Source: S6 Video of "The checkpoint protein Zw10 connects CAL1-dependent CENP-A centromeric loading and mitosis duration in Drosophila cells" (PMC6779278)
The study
The authors use cultured Drosophila S2 cells to study how the centromeric histone H3 variant CENP-A (CID) is loaded at centromeres, and whether this is related to the progress of mitosis. They change the levels of CENP-A, its chaperone CAL1 and checkpoint proteins, and film living cells.

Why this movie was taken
It is the induced condition of a CENP-A expression experiment; a separate movie shows non-induced cells. The stable line carries CENP-A-GFP under a copper-inducible metallothionein promoter, plus mCherry-tubulin. A short, mild pulse (10 µM CuSO4, 2 h) was given, then cells were washed and imaged. CENP-A-GFP marks centromeres; mCherry-tubulin marks microtubules. The frames show a green and a grey-white signal: green is presumably CENP-A-GFP and grey tubulin, though the caption does not state the colours. Single panel, DeltaVision widefield microscope, 40X, 25°C. One frame every 3 min; the printed clock runs from 0 to 36 min, a clip from a 16 h recording. Scale bar 5 µm.

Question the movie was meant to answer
How does a cell with induced CENP-A-GFP go through mitosis, and with what timing?

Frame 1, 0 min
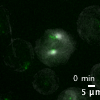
This mitotic S2 cell seems to be at the very start of division, with two separated microtubule-organising centres but no clear spindle between them. mCherry-tubulin is concentrated in two compact foci, probably centrosomes nucleating asters, and the region between them is dim and has no obvious fusiform bundle. That fits prophase or early prometaphase. CENP-A-GFP lies as a spot beside each focus, with an irregular streak next to one, so the centromeres are clustered and not aligned at an equator. Late anaphase would also put centromeres near the poles, but I see no central spindle or furrow; later frames should decide.

CENP-A replaces H3 in centromeric nucleosomes and specifies where kinetochores assemble. Kinetochores capture microtubules, and unattached ones keep the spindle checkpoint on, delaying anaphase. In Drosophila, CAL1 deposits CENP-A, and other work places much of the S2 loading in mitosis and G1. The copper pulse supplies extra CENP-A, so the experiment asks whether that changes the time spent in mitosis; this clip needs the non-induced movie for comparison.

The neighbours, with faint tubulin and weaker, variable GFP, are probably in interphase. Some GFP directly over the tubulin foci could be overlap through the depth of the cell in widefield.

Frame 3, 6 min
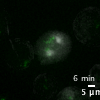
The cell is still in early mitosis, with its centromeres loosening out of their clusters before any spindle has organised them. The bright CENP-A-GFP spot beside one centrosome gives way to a string of small dots trailing away from it, and a looser patch stays next to the other. In S2 cells the centromeres form 3–6 foci through interphase and decluster in early mitosis (PMC3093364), which these changes match. Chromosome condensation and the first microtubules may move them; focus dims the signal in this cell and its neighbours alike, so the fading itself is not evidence of loss.

The two tubulin foci stay roughly 5 µm apart while the axis between them tilts by almost 20°. The printed bar would give about 11 µm, but it is about half the length expected from the same lab's 60X movies, and the smaller figure suits an S2 cell. With no central spindle, furrow or further pole separation after 6 min, late anaphase is now much less likely. The centromeres sit mostly to one side of the pole-to-pole axis, as expected if the chromosomes are not yet captured from both poles. Unattached kinetochores would keep the checkpoint on, though no checkpoint marker is imaged. Nuclear envelope opening cannot be judged here, so late prophase and early prometaphase both remain possible.

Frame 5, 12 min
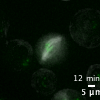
The cell has built a bipolar spindle and drawn its centromeres into it, so it is now in prometaphase and approaching metaphase. The first step shows at 9 min: mCherry-tubulin between the two foci has become a haze nearly twice as bright as at 6 min although the neighbours dim, while the centromeres are still scattered to one side. This probably marks microtubules and free tubulin entering the nuclear space. S2 mitosis is semi-closed, and prometaphase begins when the envelope opens at the poles and astral microtubules grow in (PMC6003134); the envelope itself is not labelled here.

By 12 min a continuous, bowed microtubule array joins poles about 9 µm apart, against about 5 µm between the foci at 9 min. Outward sliding of antiparallel microtubules by kinesin-5 could drive this, and a spindle turning into the focal plane could account for part of the apparent lengthening.

CENP-A-GFP now forms short streaks in the middle of the spindle, roughly parallel to its microtubules. These may be sister centromeres pulled toward opposite poles, though closely spaced neighbours could look the same. Their spread along the axis means that no tight plate has formed, and there are no two separating sets. The starting state was therefore before anaphase.

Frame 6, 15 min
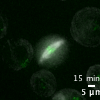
The cell is moving from prometaphase into a metaphase-like state, with its centromeres gathered at the middle of a sturdier spindle. The bowed microtubule array of 12 min has straightened into a fuller spindle with tapered poles. It has turned by a little over 10° but is less than 10% longer, so its length is already close to settled. Its mCherry-tubulin looks denser, as expected if kinetochore fibres are maturing and microtubules are being nucleated within the spindle, but the neighbouring cells brighten as well, so better focus explains at least part of the gain.

The CENP-A-GFP streaks are shorter and packed into a band across the spindle, near its midpoint. Such congression suggests that many sister kinetochores now have opposing attachments whose forces nearly balance. The band is still about 2 µm deep along the axis, so a few chromosomes may be unaligned, or sister centromeres may be stretched apart under tension. Kinetochores staggered along the axis are common even in tightly packed S2 metaphase plates (PMC6003134).

No two sets are moving poleward, so anaphase has not begun. The checkpoint may still be on, but alignment alone cannot show this.

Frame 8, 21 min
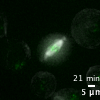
The cell is holding at metaphase, with a spindle that has become denser and more compact while its centromeres stay near the middle. By 18 min the mCherry-tubulin is concentrated into a bright body with narrow extensions ending in small foci, and this form largely persists at 21 min. The foci are probably centrosomes lying just beyond where the kinetochore fibres converge. Crosslinkers at microtubule minus ends normally hold the two together; in S2 cells, losing one of these, Asp, leaves poles unfocused and centrosomes detached (PMC10047693). The peak tubulin signal at 18 min is about a quarter higher than at 15 min, while the cell's total signal barely changes and pole-to-pole distance falls by less than 10%. This looks like fibre bundling more than spindle shortening or new tubulin, although focus may contribute.

CENP-A-GFP forms a dense cluster at 18 min and resolves into small dots at 21 min, still spread over about 2 µm along the axis. Some may be sister centromeres under tension, but I cannot pair them reliably. No sustained poleward separation is visible, so anaphase has not clearly begun; the checkpoint may remain active, or it may be satisfied with cohesin not yet cleaved.

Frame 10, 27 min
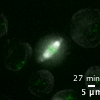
The cell is still in metaphase, but its centromeres are now better ordered, and most chromosomes are probably bioriented. The CENP-A-GFP dots scattered at 21 min draw into a narrower band by 24 min, and at 27 min they form two roughly parallel rows across the spindle, about 0.9 µm apart once the overstated printed bar is allowed for. I read these as sister centromeres facing opposite poles, held together by cohesin while kinetochore fibres stretch them apart. This strengthens the earlier suspicion of sister tension, although individual pairs still cannot be traced.

mCherry-tubulin is now concentrated in two dense half-spindles, with less in the centromere zone, as expected if kinetochore fibres end there. Pole-to-pole length stays near 10 µm, so the spindle has not begun to elongate. Its axis rocks by about 10° and back, probably as astral microtubules pull on the cortex.

The gap between the rows is close to metaphase sister spacing, so this is probably not yet anaphase, although its very first moments cannot be excluded. Such order would favour checkpoint satisfaction, but the cell has already spent about 12 min with its centromeres near the equator.

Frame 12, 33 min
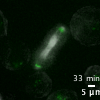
The cell has entered anaphase and separated its sister centromeres, so the checkpoint has presumably been satisfied, with separase cleaving cohesin. The two CENP-A-GFP rows at 27 min have become compact sets near opposite poles by 30 min, about 7.5 µm apart, and no lagging centromere is evident between them. The dense half-spindles are gone, as expected if kinetochore fibres shorten by depolymerising at their ends (anaphase A). The spindle is already about 15% longer than at 27 min, so elongation (anaphase B) has begun too. Other work in S2 cells likewise finds the two movements largely synchronous (PMC3080273).

By 33 min the sets are about 14 µm apart. Most of this later step is spindle elongation, probably driven by kinesin-5 sliding antiparallel microtubules, with a small remaining approach to the poles. mCherry-tubulin now forms a central spindle with a slightly narrower middle, and the cell has lengthened, but I see no definite furrow.

Anaphase began between 27 and 30 min, about 15–21 min after the bipolar spindle appeared. That argues against a prolonged arrest here, but not against a changed duration. These distances allow for the printed bar, which overstates lengths about twofold; read directly, it would give sets about 17 and 30 µm apart, too far for an S2 cell.

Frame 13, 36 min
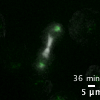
The cell has moved from anaphase B into telophase and is now in cytokinesis. Its central spindle, a broad bundle at 33 min, is pinched to a waist a little over 1 µm wide, midway between the two centromere sets, with mCherry-tubulin fanning out on either side. The faint cytoplasmic signal also narrows there, by about a quarter, into two lobes. A contractile actomyosin ring is probably closing around the bundle, positioned by RhoA activation through centralspindlin and Pebble; neither ring nor membrane is labelled.

The CENP-A-GFP sets remain compact at opposite ends, with no visible lagging centromere. They are about 12.5 µm apart instead of 14, and the tubulin foci at the poles have also come closer, so no further elongation is visible. Recoil of the daughters or tilt could explain the decrease; the neighbours fade in this frame, so the focal plane has also moved.

Furrowing is evident 6–9 min after anaphase onset, so this induced cell segregates its centromeres without obvious failure. Abscission is not shown, the GFP does not reveal whether CENP-A is being loaded now, and any timing effect needs the non-induced cells.

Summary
Kinetochores built on CENP-A chromatin capture microtubules, and sister centromeres under opposing pull align until the spindle checkpoint is satisfied and cohesin is cut. Neither checkpoint nor cohesin is labelled here, so those steps are inferred.

From 0 to 6 min the cell was in late prophase or early prometaphase: two mCherry-tubulin asters had no spindle between them, and clustered CENP-A-GFP loosened into scattered dots. At 9 min tubulin rose between the asters, probably as the nuclear envelope opened. By 12 min a bipolar spindle held the centromeres, and by 15 min they had gathered near its middle. At 18 min the fibres looked more tightly bundled. At 27 min two parallel centromere rows indicated probable biorientation under tension. Anaphase began between 27 and 30 min. By 30 min the centromeres were near the poles and the spindle had started to lengthen; elongation then carried the sets about 14 µm apart by 33 min. At 36 min a pinched central spindle and two cytoplasmic lobes showed cytokinesis under way, with abscission still to come. Distances allow for a printed bar that appears to overstate lengths about twofold.

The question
The movie answers this partly. This induced cell passes through mitosis in the normal order, without a visible lagging centromere or prolonged arrest. Bipolar spindle (9–12 min) to anaphase onset (27–30 min) takes 15–21 min, or 18–24 min if the haze at 9 min counts as the start. Furrowing is evident 6–9 min after anaphase onset. The frames at 12, 27, 30 and 36 min show this best.

The matching non-induced cell has a short spindle by 6 min and enters anaphase between 33 and 36 min, about 27–33 min later, so the induced cell is not slower in this pair. A control-dsRNA cell expressing GFP-CENP-A takes only about 15–21 min, so single cells vary as widely as this difference. Published S2 cells average 30–40 min at steady spindle length before anaphase B (PMC3080273). Whether extra CENP-A speeds or slows mitosis requires many cells. Total duration is unknown, because the cell was already entering mitosis at 0 min, the nuclear envelope is unlabelled, and the clip ends before abscission. New CENP-A loading cannot be judged either.

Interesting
1. The centromeres start in clusters beside both centrosomes (0 min). Clustering itself is normal: S2 centromeres form 3–6 foci in interphase and decluster in early mitosis (PMC3093364). A link to the centrosomes through the nuclear envelope is less certain, because widefield overlap could mimic it and the non-induced cell starts with its centromeres between the two asters. Confidence is low. Three-dimensional imaging with lamin and centrosome markers, with or without disruption of the LINC complex, would test it.

2. Small tubulin foci lie beyond the dense half-spindles (18–27 min). They suggest that kinetochore fibres are focused partly independently of the centrosomes; Asp depletion detaches centrosomes in S2 cells (PMC10047693). A similar focus appears beyond one pole in a non-induced H2B-GFP cell from this study, so it is probably unrelated to extra CENP-A. Confidence is moderate. Labelling Centrosomin and depleting Asp, Ncd or dynein would test it.

3. One centromere set appears brighter than its sister, by about 40–55% at 36 min but only 5–20% at 33 min. This could mean unequal CENP-A inheritance, as reported in Drosophila germline stem cells (PMC8564616). A focus difference is more likely, because the ratio changes within 3 min, focus shifts at 36 min, and S2 daughters inherit existing CENP-A equally on average (PMC3093364). Confidence is low. Summed z-stack intensities in many divisions, with another kinetochore protein as reference, would decide.

